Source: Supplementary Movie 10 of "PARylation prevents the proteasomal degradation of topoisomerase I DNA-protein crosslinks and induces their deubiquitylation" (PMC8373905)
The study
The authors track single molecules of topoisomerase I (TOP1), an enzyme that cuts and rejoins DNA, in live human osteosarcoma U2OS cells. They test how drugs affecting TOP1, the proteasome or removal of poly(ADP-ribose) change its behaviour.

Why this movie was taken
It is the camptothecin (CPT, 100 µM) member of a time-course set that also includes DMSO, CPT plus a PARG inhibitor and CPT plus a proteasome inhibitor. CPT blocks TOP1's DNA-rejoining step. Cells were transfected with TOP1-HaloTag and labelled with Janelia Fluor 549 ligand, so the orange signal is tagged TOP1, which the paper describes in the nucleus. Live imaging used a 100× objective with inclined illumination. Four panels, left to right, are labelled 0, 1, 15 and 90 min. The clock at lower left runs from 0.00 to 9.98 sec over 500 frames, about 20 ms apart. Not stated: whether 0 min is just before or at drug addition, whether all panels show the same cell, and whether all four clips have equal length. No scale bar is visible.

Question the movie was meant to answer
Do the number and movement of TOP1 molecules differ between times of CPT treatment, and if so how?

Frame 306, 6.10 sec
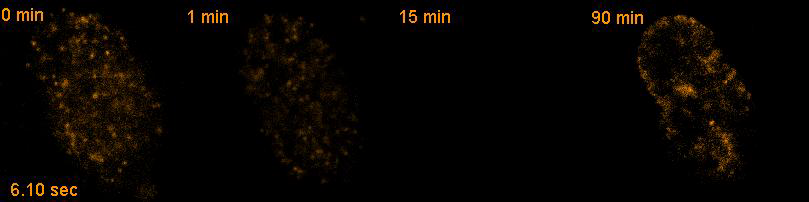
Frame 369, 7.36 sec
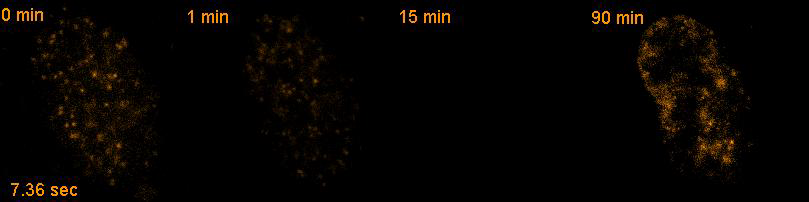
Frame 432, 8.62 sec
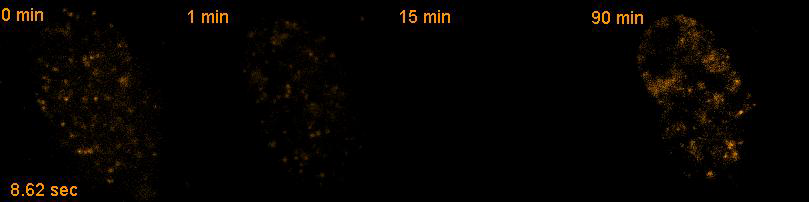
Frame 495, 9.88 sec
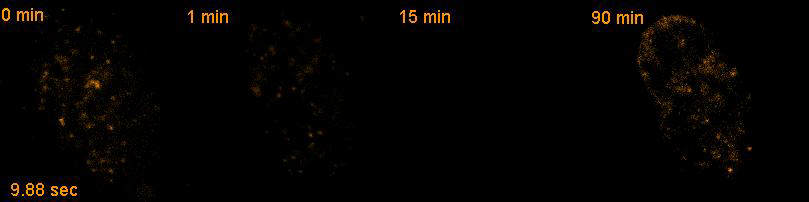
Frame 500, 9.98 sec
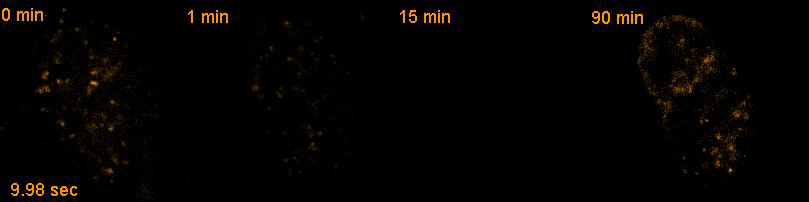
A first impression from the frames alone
One small site on the nuclear edge appears to be refilled with TOP1 again and again for about 4 s. The frames show bright TOP1 concentrations at what looks like the same edge position in sampled frames 286, 328, 343, 400, 442, 457, 471 and 485, with weak or absent signal between some of them. A similar burst was there at frame 243. The notes treated these as separate brief events, so their shared position is the new point. By inference, the site would be a locus of repeated TOP1 capture, such as a highly transcribed or replicating region where CPT-stalled polymerases keep generating supercoils. That differs both from one long-trapped complex and from random crowding. Blinking of a few bound molecules, chromatin moving through focus, or whole-nucleus brightening (seen near 4.84 s) could look alike. Position was judged by eye in sampled frames.

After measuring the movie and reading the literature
Flickering TOP1 patch is not one refilled site
A patch near the edge of one camptothecin-treated nucleus does brighten repeatedly, but the eight cited frames mix two neighbouring spots and count one stay of about a second twice, and patches with at least as many visits were found in all 15 film panels tested, including untreated and solvent controls.

The tests that could prove repeated capture of topoisomerase I (TOP1), sparse two-colour labelling and a transcription or replication marker, cannot be run on this film. The tests that can be run mostly go against it.

TOP1 relaxes twisted DNA; camptothecin locks it there. The first reader saw one small site on the edge of a nucleus, 90 minutes into treatment, apparently filling with TOP1 again and again over eight sampled frames.

An area near that edge does brighten repeatedly, from under a quarter to eight times the nuclear average, and neither drift nor whole-nucleus brightening explains it. It is among the most variable places in that nucleus. But of the eight frames, five peak near one position, and two of those, 400 and 442, belong to one unbroken stay lasting about a second. The other three lie closer to a second spot, eight to nine pixels away, that never goes dark over the interval. That leaves four visits, whose centres differ by up to about five pixels while a steady spot repeats to within one.

The visits are mixed in form. Several are about twice as broad as the settled spot, as expected of several molecules or defocus; three are compact. So passing crowds cannot account for all of them, and blinking of a few bound molecules remains possible.

Is the recurrence special? Merging flicker into visits gives five at the site where about one is expected, p = 0.01, or p = 0.08 at a looser threshold. An artificial recurrent spot was readily found, so the test works. But the site was chosen by eye. Allowing for that, chance yields a patch with five or more visits in 57 per cent of shuffles. Another patch in the same nucleus has seven. Across three panels of this film and twelve of the companion films, 15 of 15 contain a patch with at least six visits, and 13 of 15 exceed their own shuffles, including all four solvent panels. Patchy recurrence is thus common here and not tied to camptothecin; flicker of fixed spots may cause part of it.

What is seen: a patch with a few separate visits beside a persistent spot. What is untested: why. I favour ordinary uneven TOP1 distribution. The source paper's text passages, Fig. 1 and Supplementary Figs 1 and 2 give counts and jump sizes, not recurrence. Return to visited places is known for P-TEFb. The lesson is methodological: a few stills from a crowded film can turn one long stay and a neighbour into refilling.

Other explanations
1) Repeated TOP1 capture at a transcribed or replicating locus, about 6%. For: 4-5 separate visits; some compact. Against: corrected recurrence is at chance (57%); centroids differ beyond a steady spot's error; DMSO and pre-drug panels show equal or larger clusters. Decisive tests, two-colour sparse labelling and a nascent-RNA or replication marker, cannot be run on this movie.

2) Blinking of a few bound molecules within the patch, about 12%. For: compact visits at 284-296 and 327-328; the neighbour spot flickers at one position. Against: compact visits lie about 2 px or more apart; several bursts are about twice as wide as the settled spot. One colour cannot separate blinking from exchange, so this is not excluded.

3) Chromatin moving through focus, about 5%. For: broad profiles could be defocus. Against: whole-field drift under 1 px and the two neighbours uncorrelated (0.06). Local axial motion was not tested.

4) Whole-nucleus brightening, about 1%: only a small rise near frame 243; bursts survive normalisation.

5) Display or compression artefact, about 1%: at most 0.05% saturated pixels and no repeated frames. Black clipping in the 90 min panel exaggerates on/off contrast.

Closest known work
PMC4095940 (opened in passages), nearest: same - nuclear P-TEFb explores compactly and tends to revisit neighbouring sites; different - other proteins, single trajectories, no CPT. Left as new: only that patches of TOP1 signal recur within seconds, with cause unknown.
PMC8661406 (opened in passages): same - live TOP1-GFP forms foci; different - Drosophila, stable foci mostly linked to rDNA, no seconds-scale recurrence.
PMC8373905 (source, opened in passages): same data; counts and jump sizes only.
PMC13651869, PMC12026892, PMC10415302 (abstracts only): hubs or clusters of other factors in Drosophila.
Searches for TOP1 mobility, single-molecule imaging and condensates found no openly licensed report of TOP1 bursts at one site.

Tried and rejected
Dropped: my earlier statement that 0 of 12 other-movie panels match this one. It rested on a burst count sensitive to background; the like-for-like visit test gives 15 of 15 panels with larger clusters than this site. Narrowed: that the bursts are broad; 284-296, 327-328 and 343-345 are not. Event-cluster count (9 maxima near the site) discarded because 6 fell in one stay, 397-442. Track recurrence ranked fixed dim spots first and the site low (R 1-2); detection dropout inflates it. Edge kymograph dropped: the site is 9.8 px inside the smoothed edge, near the edge rather than on it. Visit scatter (1.5, 0.9 px SD) not used as proof either way because a 6 px window limits it.

